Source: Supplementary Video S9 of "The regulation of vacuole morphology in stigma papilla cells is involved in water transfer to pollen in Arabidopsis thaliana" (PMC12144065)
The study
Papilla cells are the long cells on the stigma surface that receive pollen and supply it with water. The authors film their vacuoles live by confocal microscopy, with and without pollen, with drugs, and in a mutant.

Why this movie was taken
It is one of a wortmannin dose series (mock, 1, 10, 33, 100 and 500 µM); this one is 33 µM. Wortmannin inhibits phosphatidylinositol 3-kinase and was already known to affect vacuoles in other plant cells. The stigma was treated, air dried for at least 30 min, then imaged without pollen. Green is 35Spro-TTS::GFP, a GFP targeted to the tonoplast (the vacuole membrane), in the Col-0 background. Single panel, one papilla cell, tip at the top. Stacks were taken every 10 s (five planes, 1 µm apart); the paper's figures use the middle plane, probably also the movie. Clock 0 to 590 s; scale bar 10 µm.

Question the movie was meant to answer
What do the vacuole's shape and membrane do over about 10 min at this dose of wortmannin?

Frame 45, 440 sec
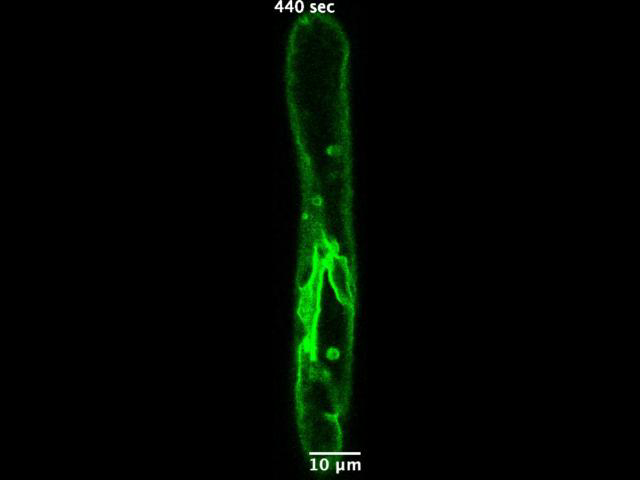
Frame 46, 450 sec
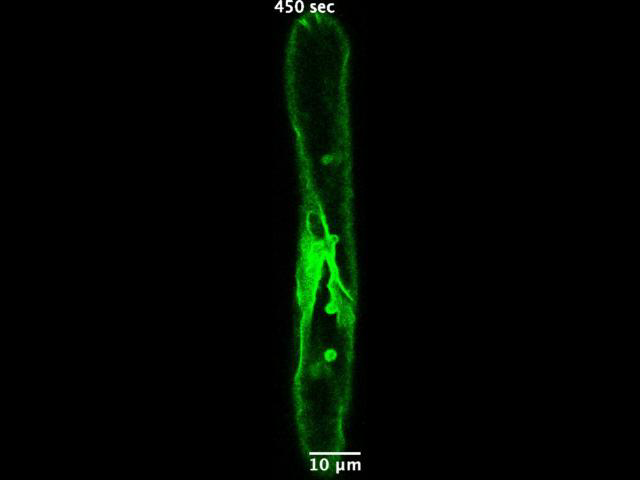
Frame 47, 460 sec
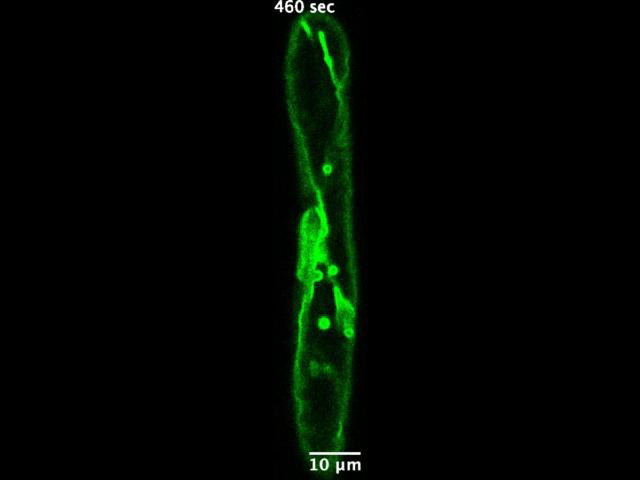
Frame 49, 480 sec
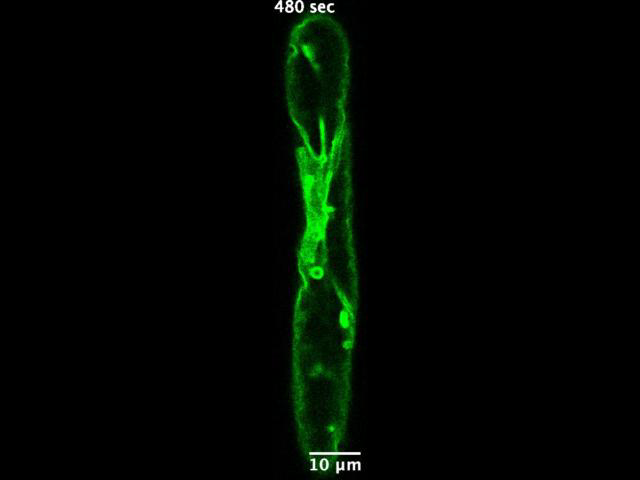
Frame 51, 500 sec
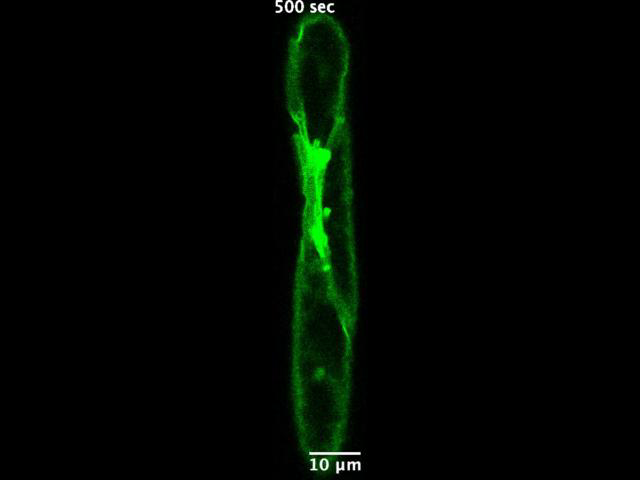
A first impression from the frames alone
Candidate bud-to-ring sequence: a protrusion of the mass becomes a ring in the same place and then stands clear. Seen: at 460 s a rounded, bright-rimmed lobe on a broad base juts from the mass into the dark lumen. At 470 s a hollow ring still touching the mass lies within about 1-2 µm of that spot. At 480 s a sharp, complete ring is there with little visible link to the mass, and earlier notes have it standing clear about 5 µm away at 490 s. Known: in plant cells, bulbs are infolded, multilayered tonoplast joined to the vacuole membrane. Inference: this may be the clearest view in the movie of how a ring arises, as a finger or fold edge that rounds up while its neck narrows. That could explain why some rings look attached and others free. A separate ring docking beside the lobe is not excluded, because a free round body lies only a few micrometres away at 460 s.

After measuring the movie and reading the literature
Vacuole membrane bulge may become a ring
In one wortmannin-treated cell a bulge on a folded vacuole membrane is followed by an attached ring at the same spot, but whether that ring breaks free is not shown; one untreated cell shows a clearer single case, in which a hollow bulb on a strand loses its visible neck and ends up apart from the strand in the one plane filmed.

The decisive tests come first: whether a ring truly buds or breaks free needs all planes, faster frames and photobleaching, and none can be done on these single-plane, 10 s movies.

Papilla-cell vacuoles contain bright rings. In other plant cells such bodies, called bulbs, are described as infolded, multilayered tonoplast associated with the vacuole membrane or its strands. The first reader thought this movie shows one arising.

The shapes are there, once, in one cell. At 460 s a 2.2 µm lobe projects from the folded mass. At 470 s a hollow ring lies 1.6 µm away, fused with the mass. At 480 s it is sharp, 1.1 µm further, and still weakly linked. At 490 s an isolated ring of similar size stands 5.4 µm away. These first two shifts fit the steps of two tracked rings.

Several measurements cut the other way. Free bodies of the later size exist at 440-460 s; the lobe is smaller than the ring; the link does not weaken steadily (210, 240, 126, 42). Most important, a second ring at 470 s lies 0.93 µm from the 490 s ring. So lobe to attached ring is likelier than not, and attached ring to free ring is not.

I then scanned all frames of five other movies. One, the mock, has one clearer event. A strand carries a hollow bulb; its neck dims from 212 to 94 by 550 s, and by 580-590 s a ring stands apart from the strand. The gap then reads 24-38 at its darkest, within lumen background (95th percentile 39), although a dim spot persists mid-gap and 570 s is less clear. This shows that wortmannin is not required for such an event in that cell. It says nothing on rates.

A counterexample limits this. At 100 µM a stalked pair looks nearly separate at frame 45, and a stalk is seen again at frame 46. A lost link in one plane is therefore not proof of release.

The paper speaks of tonoplast invagination, which it finds constantly only with wortmannin, and prints one still per minute. Its Fig. 4d shows the 480 s ring unmarked; Figs 2b and 4a stop before the mock separation. It does not say how rings form. The nearest paper I opened proposes that a bulb forms when a strand fails to elongate and is later reabsorbed. What remains new is one mock event suggesting that a bulb can end apart from a shortening strand. Scission, contents and cause are inferred. The original Saito and Uemura papers were not read.

Judgement: real shapes, plausible but unproven budding, a new case of known bulb behaviour.

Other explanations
1. A separate ring docks at the mass, about 25% for rings A/480 s. For: a 2.6 µm free ring leaves its place between 460 and 470 s. Against: reaching ring A needs 11.1 µm in 10 s; ring B is nearer (6.8 µm). Tracked quiet-phase rings step at most 3.8 µm, but the free ring's preceding link is about 6.4 µm, so fast moves in this phase are possible.
2. Plane change: a fixed fold or bulb is cut at different heights, about 15% for the whole 460-480 s series; for any claim of release it cannot be excluded. For: Methods show only the medial slice; the 100 µM pair. Against in the mock: strand end and ring both stay visible with an open gap at 580-590 s.
3. The 490 s ring is ring B, about 55%. For: 0.93 µm, same size and core/wall ratio. Against: no similar body at that spot at 480 s (local maximum 171), so it must leave and return to the plane.
4. Wortmannin effect: untested. The one clear case is in mock (1 cell), so the drug is not required there; rates cannot be compared with one cell per dose.
5. Tag effect: GFP dimerisation has been proposed to cause bulbs (discussed in PMC4411111); untestable here.

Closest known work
Nearest opened: PMC4411111 (RBB1; passages and Discussion). Bulbs 1-10 µm, multilayered, tied to the tonoplast or transvacuolar strands; proposes a bulb forms when a strand initiates but fails to elongate, then is reabsorbed. Same: bulbs linked to strands. Left as new: one followed mock event in a papilla cell where a bulb on a shortening strand ends apart from it in one plane.
PMC1190192 (passages): bright 5-10 µm spheres in PEG-stressed tobacco cells, moving in the lumen but apparently attached to the periphery; notes that bulbs may be incompletely closed. Differs: no release.
PMC3438137 (passages): DMP1-eGFP induces bulbs in tobacco. Differs: overexpression, no strand break found.
PMC8433588 (abstract only): tonoplast budding versus nanotubes around droplets in seed vacuoles.
PMC12934144 (abstract only): microautophagy, invagination of the vacuole membrane then pinching off into the lumen, so pinching off as such is a known kind.
PMC5181587 (abstract only): wortmannin causes vacuole fusion in zig-1.
Saito 2002 and Uemura 2002, likely the closest bulb imaging, were not read.

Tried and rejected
Nearest-neighbour tracking alone: ambiguous because of ring B. Size matching alone: favours a pre-existing ring, but the lobe is merged with the mass so its diameter is poorly defined. Automatic round-body detection missed both 470 s rings, so its absences were not used. Mock areas (238, 128, 102, 98 px): the first includes strand, so not used as shrinkage. 100 µM bead release at frames 54-58: dots already separate at frame 54. 100 µM stalked pair, frames 40-46: tried as a second detachment, but a stalk is seen again at frame 46, so it counts against reading a lost link as release. Not opened: 1 µM, E-64d, PDMP, pollinated and rop2 movies (limit of five).

